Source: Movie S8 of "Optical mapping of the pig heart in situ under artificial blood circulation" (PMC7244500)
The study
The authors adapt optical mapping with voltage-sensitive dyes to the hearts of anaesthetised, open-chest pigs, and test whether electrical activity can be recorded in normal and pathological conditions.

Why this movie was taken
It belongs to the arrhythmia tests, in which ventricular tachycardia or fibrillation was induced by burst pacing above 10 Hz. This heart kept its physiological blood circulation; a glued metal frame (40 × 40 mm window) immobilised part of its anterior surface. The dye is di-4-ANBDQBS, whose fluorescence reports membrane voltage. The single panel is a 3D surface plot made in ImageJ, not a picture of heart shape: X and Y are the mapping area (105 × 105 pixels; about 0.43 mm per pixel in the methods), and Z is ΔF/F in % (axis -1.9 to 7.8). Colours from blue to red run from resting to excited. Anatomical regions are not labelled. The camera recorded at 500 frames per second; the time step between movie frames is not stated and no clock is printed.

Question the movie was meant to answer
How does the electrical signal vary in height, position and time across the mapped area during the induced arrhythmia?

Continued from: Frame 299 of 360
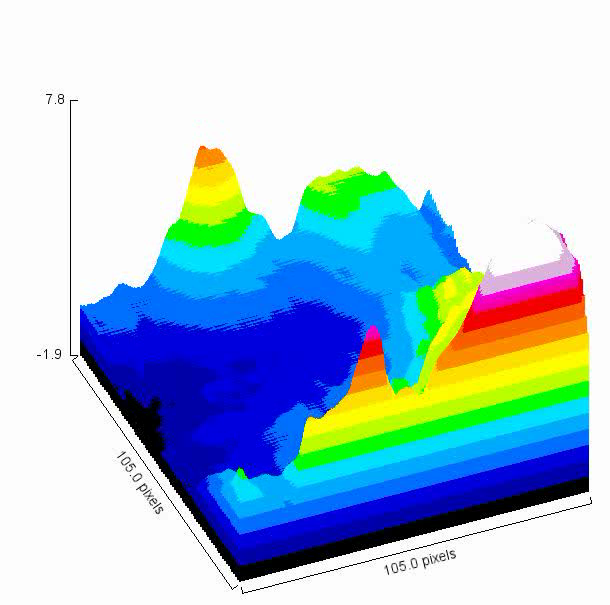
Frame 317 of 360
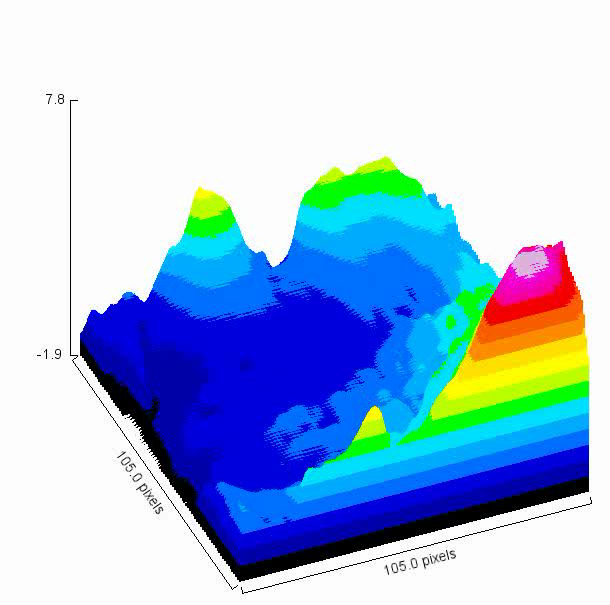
The far-side dome is still depolarising, but slowly and toward the far corner rather than back toward the starting side, while every older excited region recovers. Its summit gains a little height, shifts toward that corner and absorbs the far-corner spike, which now fits local activation ahead of the dome better than edge noise. The notch beside the starting-edge peak deepens as that peak sinks, so no front is invading it; the first turn also left a notch there.

Potassium currents presumably lower the near corner and front-edge peak, with the rest of the front edge nearly back to rest. A continuous low belt now links dome and near corner. Some of it is merely uncovered by the falling front edge, but it makes surface rotation somewhat more plausible without excluding deeper breakthrough.

The centre stays near rest, with at most a very slight lift, and no steep front enters it. Meanwhile the side edge drops to or below the bottom of the labelled scale, favouring drift or motion there.

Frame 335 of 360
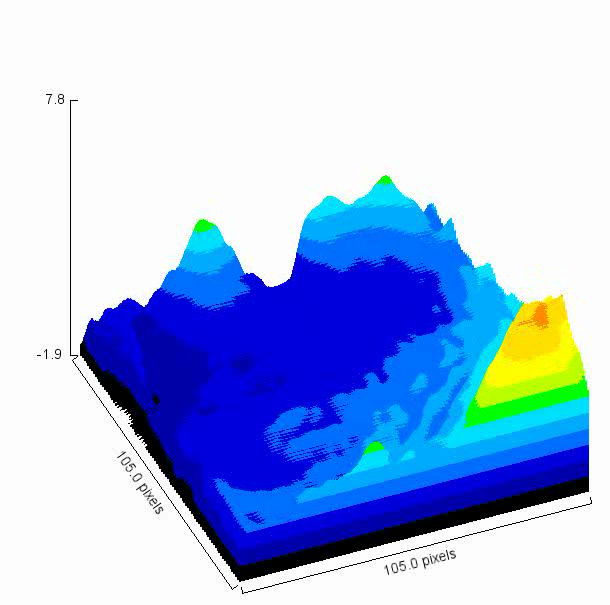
The mapped muscle is now repolarising almost everywhere, and the second turn has stalled instead of re-exciting the centre. The far-side dome, which was still gaining height, sinks steadily and its low skirt withdraws from the centre. On the first turn, a tongue of depolarisation left this flank and crossed the centre to the side edge; none forms now, although the same interval has passed since the dome appeared.

The centre has been at rest for some time and is probably excitable. The dome may therefore have supplied too little current to fire it, or may partly reflect activity deeper in the wall or outside the window.

The near corner loses height fastest, fitting potassium currents ending its plateau, and its return from the top of the scale argues against a fixed artefact. The starting-edge and front-edge peaks also fall, continuing their late recovery. The patchy belt beside the near corner sinks only slowly and stays low, so uneven baseline may contribute. Re-entry may have ended here, or the wave may return from outside the view.

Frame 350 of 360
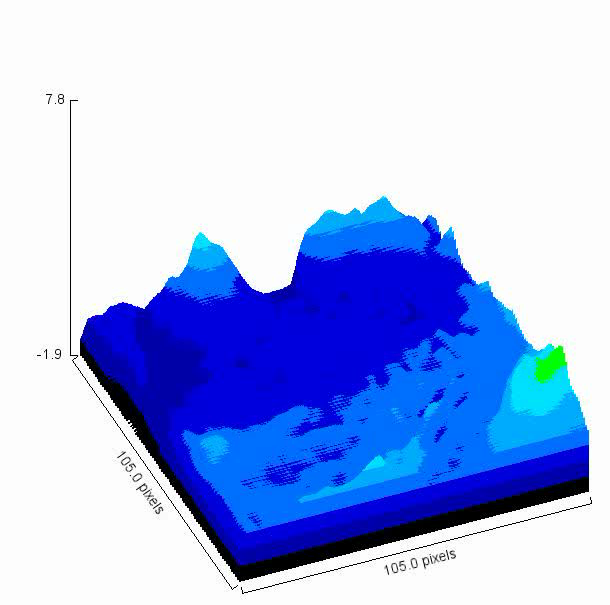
The last depolarised regions are finishing repolarisation, and no new wave has clearly begun. The near corner drops quickly, by about two thirds, and the dome and starting-edge peak sink more slowly, as potassium currents presumably close their plateaus.

Where the side edge meets the front part of the muscle, cells lift slightly from rest. The lift spreads from the front end and the patchy belt, fills the resting gap between them, and late in the interval gains a small local summit, but it adds less than 1% where both earlier waves reached 4 to 5%. It could be the electrotonic foot of another front, or signal from deeper muscle, but recovery of the baseline or of motion along this edge fits equally well, since muscle farther along the edge had fallen below its starting level. The starting corner and the middle of the side edge stay at rest, so no activity visibly travelled through them. If it is a foot, entry from outside the window or from depth is more likely than a repeat of the first surface turn. Whether re-entry has ended remains open.

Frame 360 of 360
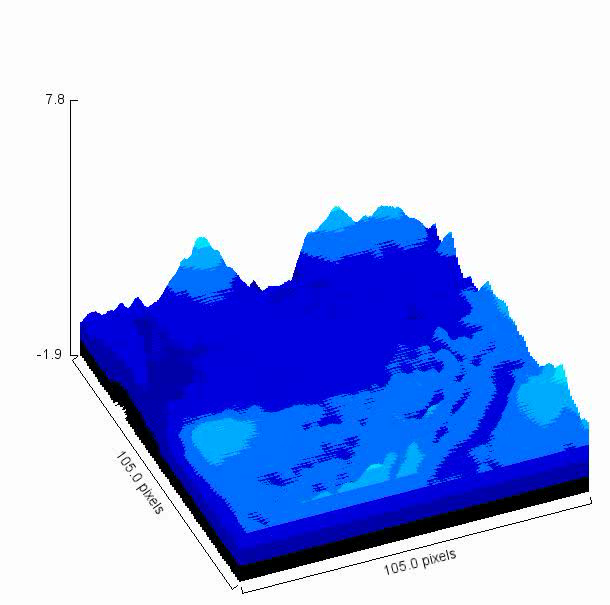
The side-edge muscle near the front is still lifted weakly at the end, without becoming a clear new wave. The small summit there widens, then levels off low on the ΔF/F scale, with no steep flank spreading into the resting centre or starting corner. A subthreshold lift passed through gap junctions, activity deeper in the wall, or baseline and motion recovery all remain possible.

Elsewhere, potassium currents presumably continue to close the plateaus. The near corner falls fastest, and a resting strip opens between it and the patchy belt, so the two no longer behave as one region. The dome and starting-edge peak sink only slightly.

The movie thus shows one return into previously excited muscle, a second pass that spread two ways and also appeared at the near corner, and a far-side dome that failed to re-excite the centre. The surface sequence allows unstable re-entry, but the peaks that grew in place fit waves surfacing from within the wall just as well. The movie cannot show which, or whether the arrhythmia ended or continued beyond the window.

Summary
Gap junctions couple the pig's ventricular muscle cells, so sodium current in one cell can excite the next, while calcium current sustains the plateau and potassium currents restore rest. These currents are known from other work; the dye shows only the summed voltage, and in rabbit heart 90% of its light came from within nearly 5 mm of the surface (PMC4400155).

Excitation begins in patches along one edge (frame 1), leaves the starting corner and builds a crest along the front edge (frames 41–82). As the crest recovers, activity turns along the far side (frames 106–140) and a tongue crosses the centre to the side edge (frame 172). After a pause it spreads both ways, back to the starting corner and on to a second front crest (about frame 217), and the near corner fires too (frames 240–280). A second far-side dome rises (frames 291–317) but sinks without re-exciting the centre (frame 335). By frame 360 the muscle is mostly near rest. The surface sequence allows unstable re-entry; the movie's own legend prefers possible intramural propagation, and several peaks that grow in place fit it.

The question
The movie answers it partly. Signal height varies strongly: most muscle is below 1% in frame 1, the front crest reaches the top of the ΔF/F scale by frame 82, and by frame 360 most muscle is low again. The high region moves from starting corner to front edge (frames 41–82), far side (frame 140) and side edge (frame 172). Frames 217–280 show a second, altered pass, and frames 299–335 a failed turn. The front-edge upstroke repeats after about 170 frames, so activity is sequential and partly repeatable. If each movie frame were one 2 ms camera frame, that would be about 340 ms, but the time step is not stated, so rate and conduction speed stay unknown. Tall crests hide the muscle behind them, including the centre for much of both passes. Motion and uneven dye signal prevent height from being read as absolute voltage, and tachycardia cannot be firmly separated from fibrillation.

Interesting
1. The starting-edge peak stays high while surrounding muscle recovers, on both passes (frames 82, 280). Its cells may have longer action potentials, which could promote block. Confidence is moderate to low, since contraction could mimic this. A contact electrode recording monophasic action potentials there, or ratiometric imaging, would test it.

2. The near corner responds weakly to the first wave (about 2% at frame 140) but is strongly excited by the second, its outer end rising slightly before the strip beside the crest (frames 238–247). A second front may arrive from outside the window or from depth. Confidence is moderate that the route changed, low on why. Dense surface electrodes over a wider field, with needle electrodes at that corner, could separate the two; fibre and connexin-43 histology would test for poor coupling at the flank.

3. The far-side dome sends activity back on the first turn (frames 140–172) but not on the second (frames 299–335), although the visible centre looks rested. The second dome hugs the edge and leaves the muscle just inside it near 1%, so it may supply too little current, or be the surface trace of a wave deeper in the wall. Confidence is moderate in the failure, low in its cause. Needle electrodes through the wall, with a wider surface map, would distinguish these.

